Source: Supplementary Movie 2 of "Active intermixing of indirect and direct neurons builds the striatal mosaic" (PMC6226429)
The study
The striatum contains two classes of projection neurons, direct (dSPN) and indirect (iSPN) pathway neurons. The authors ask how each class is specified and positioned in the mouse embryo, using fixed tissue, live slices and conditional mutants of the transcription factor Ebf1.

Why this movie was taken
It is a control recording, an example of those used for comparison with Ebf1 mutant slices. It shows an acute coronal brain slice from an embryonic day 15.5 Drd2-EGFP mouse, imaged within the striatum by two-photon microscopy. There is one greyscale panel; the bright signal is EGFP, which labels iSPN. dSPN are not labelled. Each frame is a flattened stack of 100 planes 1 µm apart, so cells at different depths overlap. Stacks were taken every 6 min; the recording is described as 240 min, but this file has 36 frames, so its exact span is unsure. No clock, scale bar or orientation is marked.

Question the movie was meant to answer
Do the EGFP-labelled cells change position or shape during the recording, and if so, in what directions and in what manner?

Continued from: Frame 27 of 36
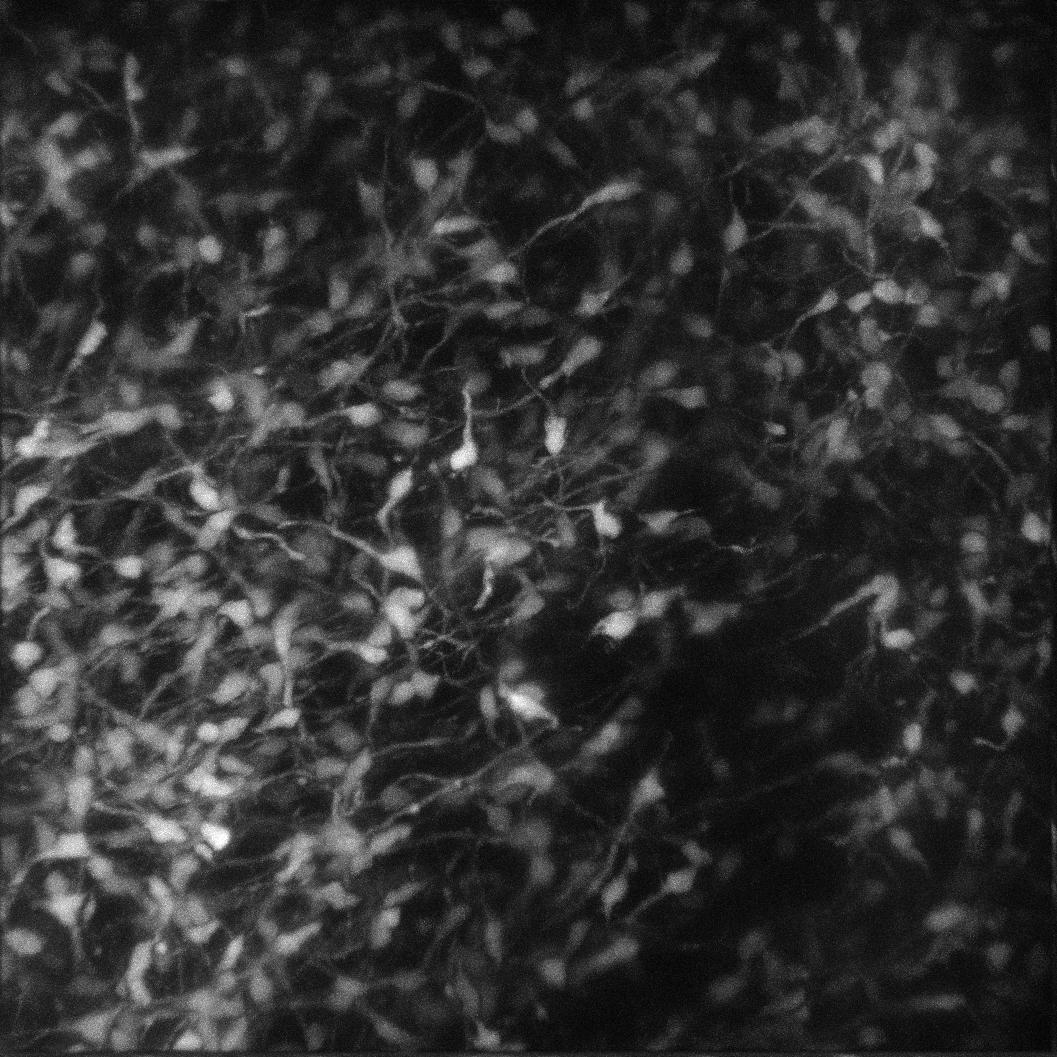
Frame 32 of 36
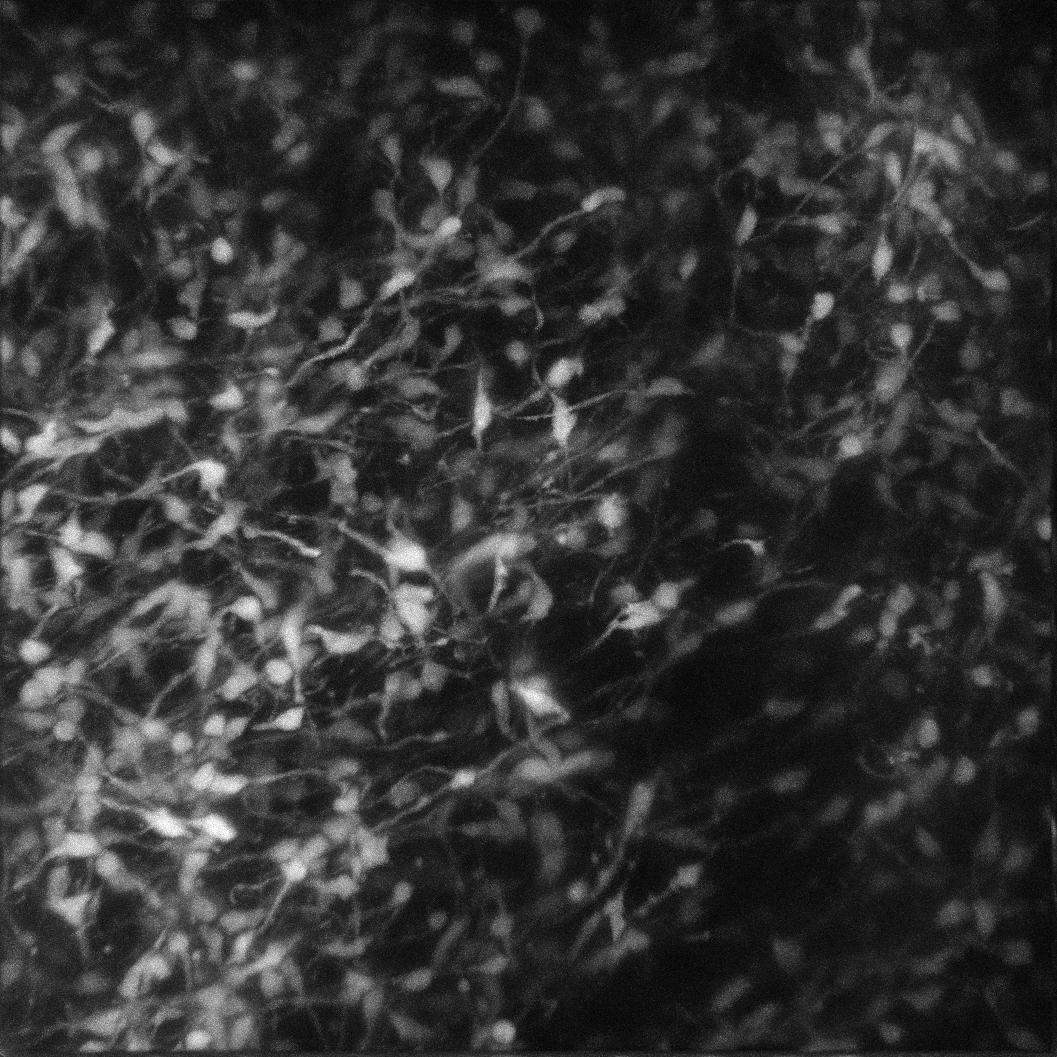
The iSPN can carry out the soma step long after the process that guides it has formed. The bright mid-field iSPN, whose long upward process was in place well before this, now draws its cell body into it: the soma narrows to a spindle and climbs about one and a half soma lengths over five intervals, at right angles to the slice drift, with a similar small advance each time. This steady creep would fit continuous pulling on the nucleus, probably by dynein along microtubules, rather than one abrupt release, but neither motor is seen.

Across the sparse territory, an arched iSPN moves faster: its soma leaves the bend within the first interval, by more than a soma length, and settles as a spindle along its former process, against the drift. Speckled signal replaces the rounded soma behind it; that cell may have degenerated or left the imaged depth. Near mid-field, the spindle iSPN that had earlier descended into a curved process waits, then slips downward again in the last two intervals until it overlaps a neighbour, so its endpoint is uncertain. The sparse-edge iSPN stays put until it stretches into its process in the last interval.

A long process brightens in the upper striatum together with its soma, better explained by entry into the imaged depth than by outgrowth. Headings still differ between neighbours.

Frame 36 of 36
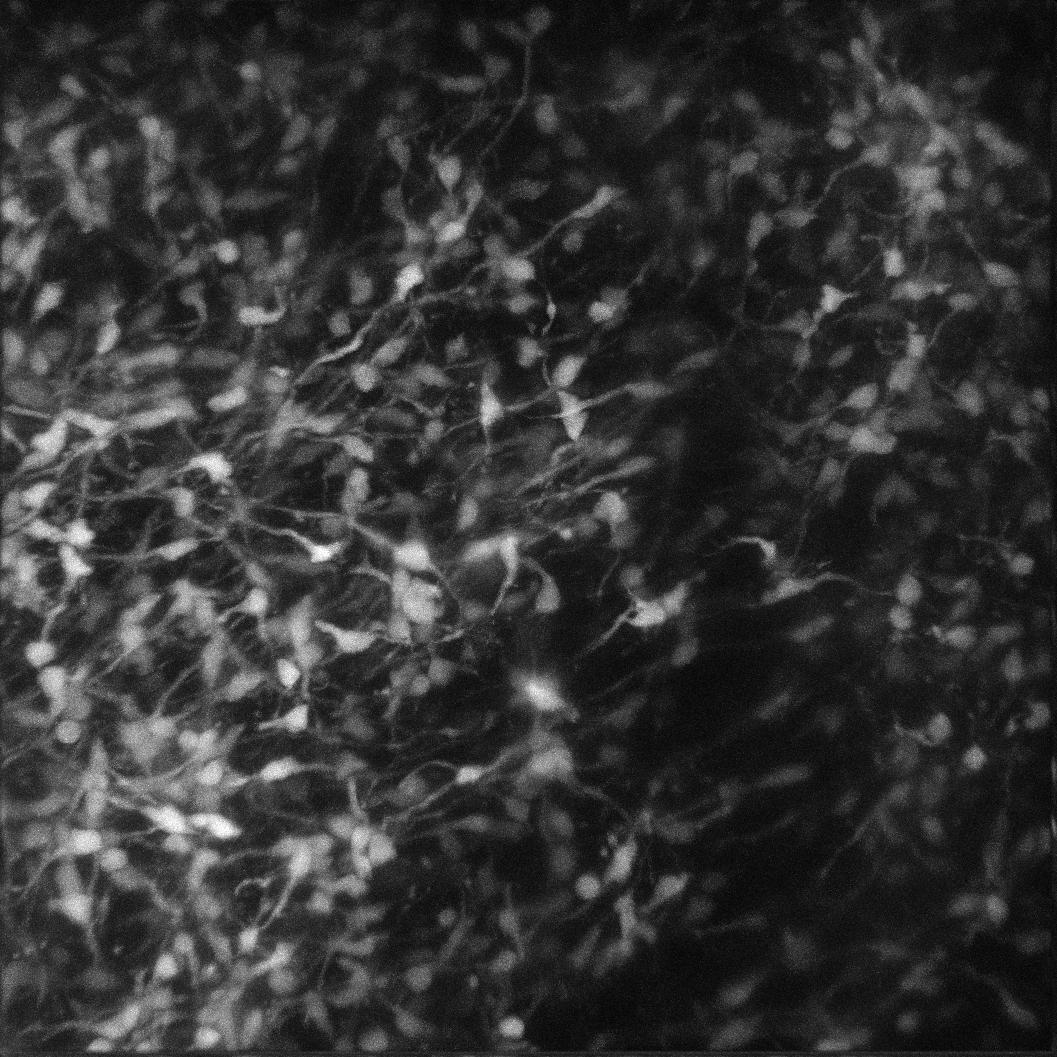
The iSPN keep travelling along their own processes to the last frame, and the clearest moves oppose each other. In the crowded left striatum, one soma leaves a knot of crossing neurites and slides left, against the drift. It covers about two soma lengths over three intervals, becomes a spindle and then holds. Below it, another iSPN appears to move its soma rightward by about two soma lengths into a long process, well beyond the drift. The sparse-edge iSPN ends another long pause: having stretched into its process, its cell body advances about two soma lengths along the border, most of it in the first interval, and leaves a thin beaded strand behind. This is the same sequence of waiting, stretching and stepping it has shown before, so one neuron can repeat the cycle on a steady heading.

The bright mid-field iSPN that had been creeping upward now only drifts, its visible process shorter, so steady travel also gives way to pausing. In the last interval a bright process tip swells into a small angular body: a nucleus may be arriving, or a soma may have entered the imaged depth.

Across the recording, iSPN move individually, intermittently and in many directions, which could help them intermix with dSPN, although dSPN are unseen here.

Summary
The embryonic striatum is mixing two projection neuron classes, and this slice shows that EGFP-labelled iSPN inside it are still migrating. They move one at a time, in steps. A neuron holds out a leading process, waits, then brings its soma into it, which fits nucleokinesis, probably with actomyosin pushing and dynein pulling on microtubules as in other migrating neurons (PMC7490296; not seen here). By about 24 min neighbours were moving on different headings. Between 24 and 30 min one apparently jumped nearly two soma lengths and then rested. The neuron at the edge of the iSPN-poor territory repeated the sequence three times on much the same heading: stalled at 42 min, stretching by 60, settled one step on by 84, paused to 120, advanced over two soma lengths by 132, paused to about 180, then advanced about two more by 210. The bright mid-field neuron had its long process in place by 108 min but drew its soma upward only between about 156 and 192 min, then stopped. Most others largely drifted with the slice. Opposing moves continued to the last frame, about 210 min at the stated interval.

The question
Yes, iSPN change both position and shape. Somata travel along their own processes in many directions, sometimes opposite between neighbours, with jumps or slow creep separated by pauses. Processes also fork and retract without soma travel. Frames 5–8, 10–15, 19–23, 23–27 and 27–36 show this best. Of about 400 soma track segments lasting at least 30 min, about a fifth ended close to a soma length or more from their start once drift was removed; this is a lower bound, because fast jumps and overlap break tracks. Their headings filled every direction. A modest excess pointed opposite to the slice drift, as it did, more or less strongly, in the paper's other three movies relative to their own drift, so uneven drift through the depth is as likely a cause as guidance. The movie answers clearly that movement is individual, intermittent and multidirectional. It answers only partly for the population: depth shifts (most clearly at 66–72 min) and overlap hide identities and vertical movement, and without marked orientation a weak anatomical bias cannot be excluded. It cannot show mixing with dSPN or any Ebf1 effect.

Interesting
First, a long process and soma travel are separable: the mid-field iSPN waited roughly 50 min with its process in place, and a long-processed neuron in the crowded left-central region kept its process to the end with little travel beyond drift. A gate on nuclear movement, or settling and early differentiation, could explain this. The separation is fairly sure, its cause a guess; image centrosome and nucleus while inhibiting myosin II or dynein.

Second, somata both jump and creep: some covered more than a soma length within 6 min, while the mid-field soma took about 30 min for one and a half. This could reflect different motors or different tissue resistance. Moderately sure, since 6-min sampling may blur short jumps; image sparsely labelled cells every 30 s in three dimensions.

Third, iSPN enter or skirt a territory with few labelled cells. It might be an axon bundle, a dSPN-rich zone or damaged tissue. Its sparseness is clear, its identity unknown; stain the imaged slice for axons, dSPN and cell death, or repeat with a dSPN reporter.

